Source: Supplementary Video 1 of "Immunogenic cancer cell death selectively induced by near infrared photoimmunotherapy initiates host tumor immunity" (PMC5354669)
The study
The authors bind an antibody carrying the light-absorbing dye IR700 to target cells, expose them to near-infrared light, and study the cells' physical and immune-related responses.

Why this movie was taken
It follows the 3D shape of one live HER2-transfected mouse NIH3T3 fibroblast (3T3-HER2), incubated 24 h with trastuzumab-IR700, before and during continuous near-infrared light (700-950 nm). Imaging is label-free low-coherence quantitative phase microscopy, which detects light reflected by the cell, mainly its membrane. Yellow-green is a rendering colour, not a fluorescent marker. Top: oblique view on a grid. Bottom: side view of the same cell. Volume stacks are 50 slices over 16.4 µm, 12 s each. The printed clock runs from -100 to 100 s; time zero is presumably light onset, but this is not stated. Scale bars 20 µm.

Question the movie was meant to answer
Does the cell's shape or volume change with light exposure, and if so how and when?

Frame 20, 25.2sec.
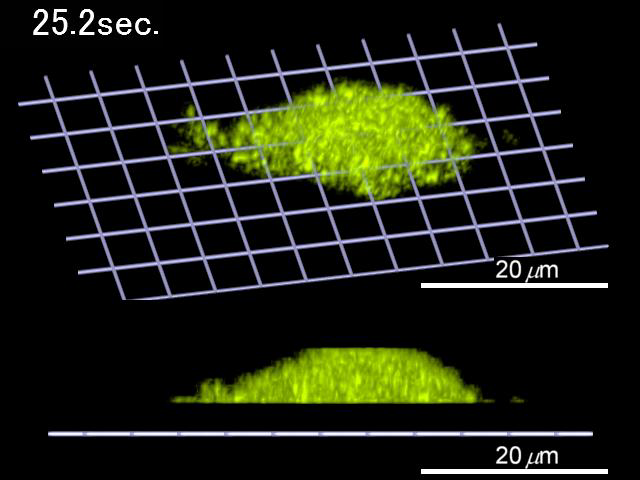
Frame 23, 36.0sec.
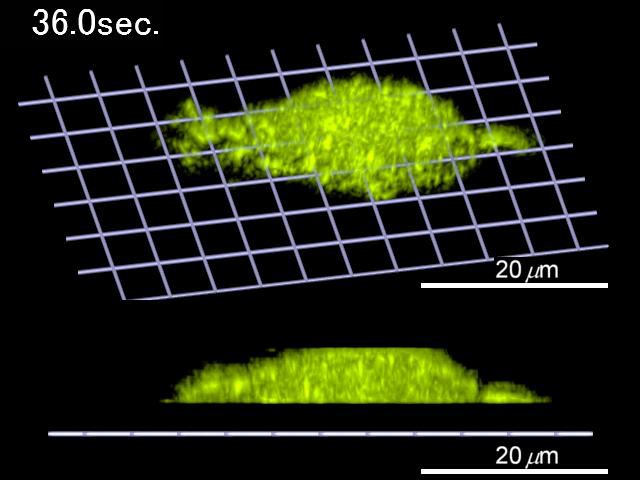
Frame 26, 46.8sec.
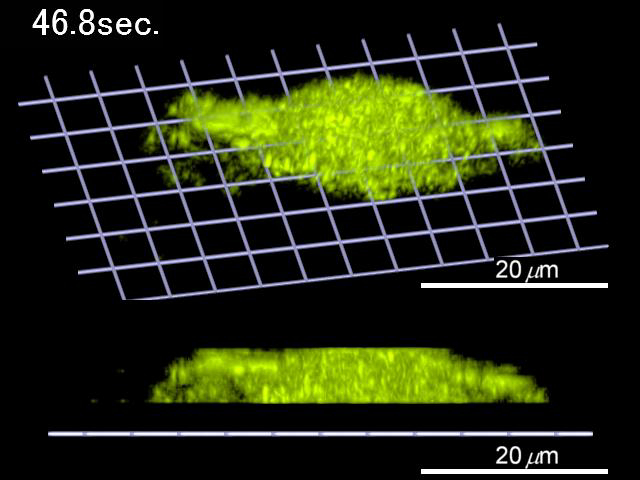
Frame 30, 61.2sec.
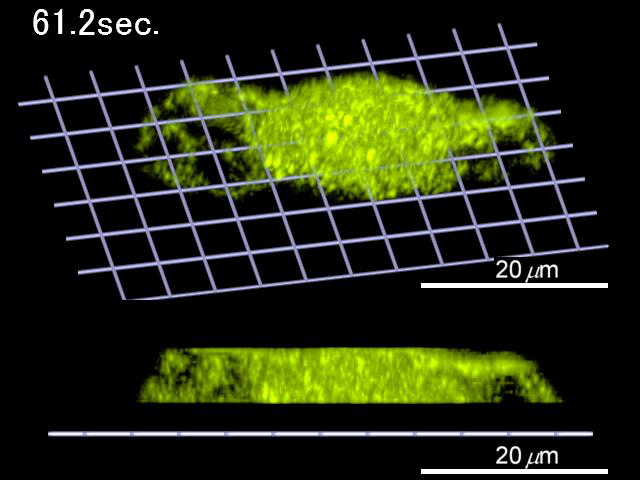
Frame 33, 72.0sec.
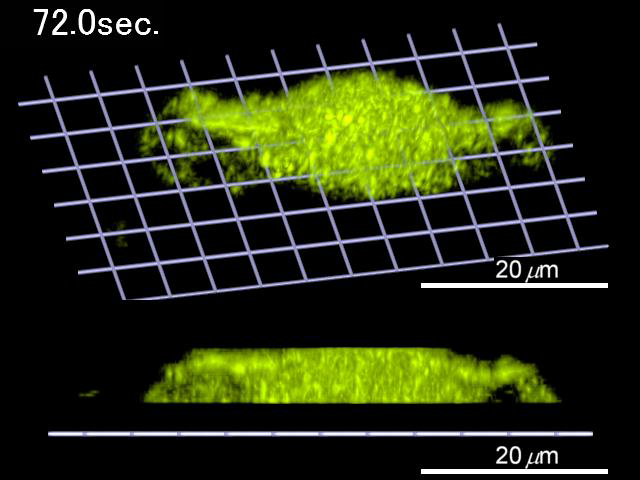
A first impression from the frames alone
A dim pocket starts low at the process-body junction and spreads upward beneath a bright layer. Seen: the pocket is a faint patch near the lower cut at 43.2-46.8 s. It enlarges to about 57.6 s and spreads upward by 61.2 s, while the neighbouring dome keeps its dense texture up to a sharp border. Inference: dilute fluid probably collects where the organelle-rich body ends, or the membrane separates from a cytoskeletal gel that stays with the body. Uniform dilution of the cytoplasm would not give such a local, sharp-edged pocket. Known: a cell's interior can behave as a porous gel in which fluid pressure stays local for seconds. A process peeling off the substrate, or a region whose reflection falls below the display threshold, remains possible because the lowest 3-4 µm is missing.

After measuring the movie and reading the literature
Dying cell's thin ends balloon with dim centres
In 3 of 4 thin ends in two light-treated cells, the end inflated into a bright-walled balloon with a dim centre while the rendered cell body stayed dense; what fills the balloons is untested, and the pocket's upward spread largely follows the rising roof.

A fibroblast takes in water when an antibody-bound dye on its membrane is lit. The first reader saw a dim pocket start low where a broad process meets the body, then spread upward under a bright layer. The pocket is real in the rendering; its special place is not, and its upward direction is largely geometry.

What fills it cannot be tested here: there is no fluid, membrane or actin marker and no raw reflection data.

At the left junction the dim area grows from 14 px at 43.2 s to 372 px at 54 s, while the neighbouring rendered dome has none; growth appears at three thresholds. A second patch lies farther out in the same process, and the opposite process holds a clearer cavity (652 px at 61.2 s). So 2 of 2 ends of this cell are involved.

The rapid stacks cover only 5.6 um and miss roughly the lowest 3.4 um. As each roof climbs through this window, the region below is uncovered, and when both roofs sink after 61.2 s the cavity tops sink too. The match is not perfect: on the right the cavity top rises 21 px against 16 for the brightest layer, and on the left the interior brightens and the patch shrinks tenfold while the roof edge drops only about 5 px.

In Video 2, the 5 s exposure at full depth, one of two ends turns from a low mound into a closed ring with a dim centre: height 28 to 77 px, dim fraction 0.003 to 0.41. That makes 3 of 4 ends in 2 of 2 treated, swelling cells, provided the pinched-off object belongs to that cell. No arched cavity is seen in the one dextran cell, by eye only. The one untreated, lit cell has a gap of up to 0.14 that comes and goes without inflation, so a dim spot alone is not specific.

Most likely the ends balloon osmotically and hold few scattering structures. Threshold effects, lifting off the glass or a vacuole remain possible, and the left cavity nearly disappears in the 100 s render.

The source paper plots whole-cell volume; Fig. 1Ab's last panel shows the balloon without comment. The same group's next paper reports blebs and rupture in the outer quarter, both ends of the long axis deforming. What is left is the dim centre beside a dense body: a modest new case, in two cells. Next test: full-depth stacks with cytosolic GFP, membrane dye and LifeAct.

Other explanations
1. Display threshold, rendering, oblique-membrane reflection or speckle alone, about 15%. For: rendered amplitudes, dome interior possibly hidden, left patch 25 px distal and 3 px junction in the 100 s render with different gain. Against: growth at three thresholds; closed ring in Video 2.
2. Process lifting off the glass with medium beneath, about 10%. For: the slab misses roughly the lowest 3.4 um; an untreated cell shows a junction gap. Against: the Video 2 ring reaches the substrate and the 100 s render of Video 1 reaches the base.
3. Fluid front rising through a porous gel (first reader's dynamics), about 10%. For: cytoplasm can sustain pressure gradients (PMC13008352); the right cavity top rises 5 px more than the peak. Against: most of the rise matches the roof, reverses with it, and occurs at both ends.
4. Membrane-bound vacuole: not excluded; no marker.
5. Focus shift or tilt causing the fall after 61.2 s: left and right move by different amounts (6 and 3 px at frames 30-31) and the lowest outline does not shrink, but the dome texture is vertically streaked, so the drift test is weak; not excluded. Membrane rupture could also give the fall; untested.

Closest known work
Nearest: PMC5732807 (opened). Same group, method, 3T3/Her cells and treatment. Same: blebs enlarge and coalesce, damage and rupture lie in the outer quarter near the adhesion edge, both ends of the long axis deform. Left as new: the dim interior of the swollen ends beside a dense body, absent from its text; its figures and videos could not be viewed, so they may show it.
PMC13008352 (opened in part): prolonged fluid injection delaminates membrane into large blebs before lysis; different trigger.
PMC10778383 (opened in part): blebs form at edges lacking dense vimentin; analogy only.
PMC4395349 (opened in part): membrane detaches from broken cortex under cryoprotectant. PMC8293990 (opened in part): osmotic swelling and blebbing in pyroptosis.
PMC7817837, PMC6391022 (abstract only): fluid, inflow-driven bleb interiors.

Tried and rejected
Threshold-only explanation tested at T=50/75/100: growth survives, peak frame shifts. Uniqueness to the junction: rejected. Independent upward front: disfavoured, not excluded, since the right cavity top outruns the peak by 5 px. Dextran dim fraction is about 0.5 in every frame including before light because the crop includes dark area, so it is not used as a negative; the dextran negative is by eye only. Early Video 2 dome values (0.24-0.29) are probably inflated by floating specks; frame 7 process value (0.19) is reported but follows the light flash closely. Oblique ROI mean uninformative. Dome shift of 0 is a weak drift test.

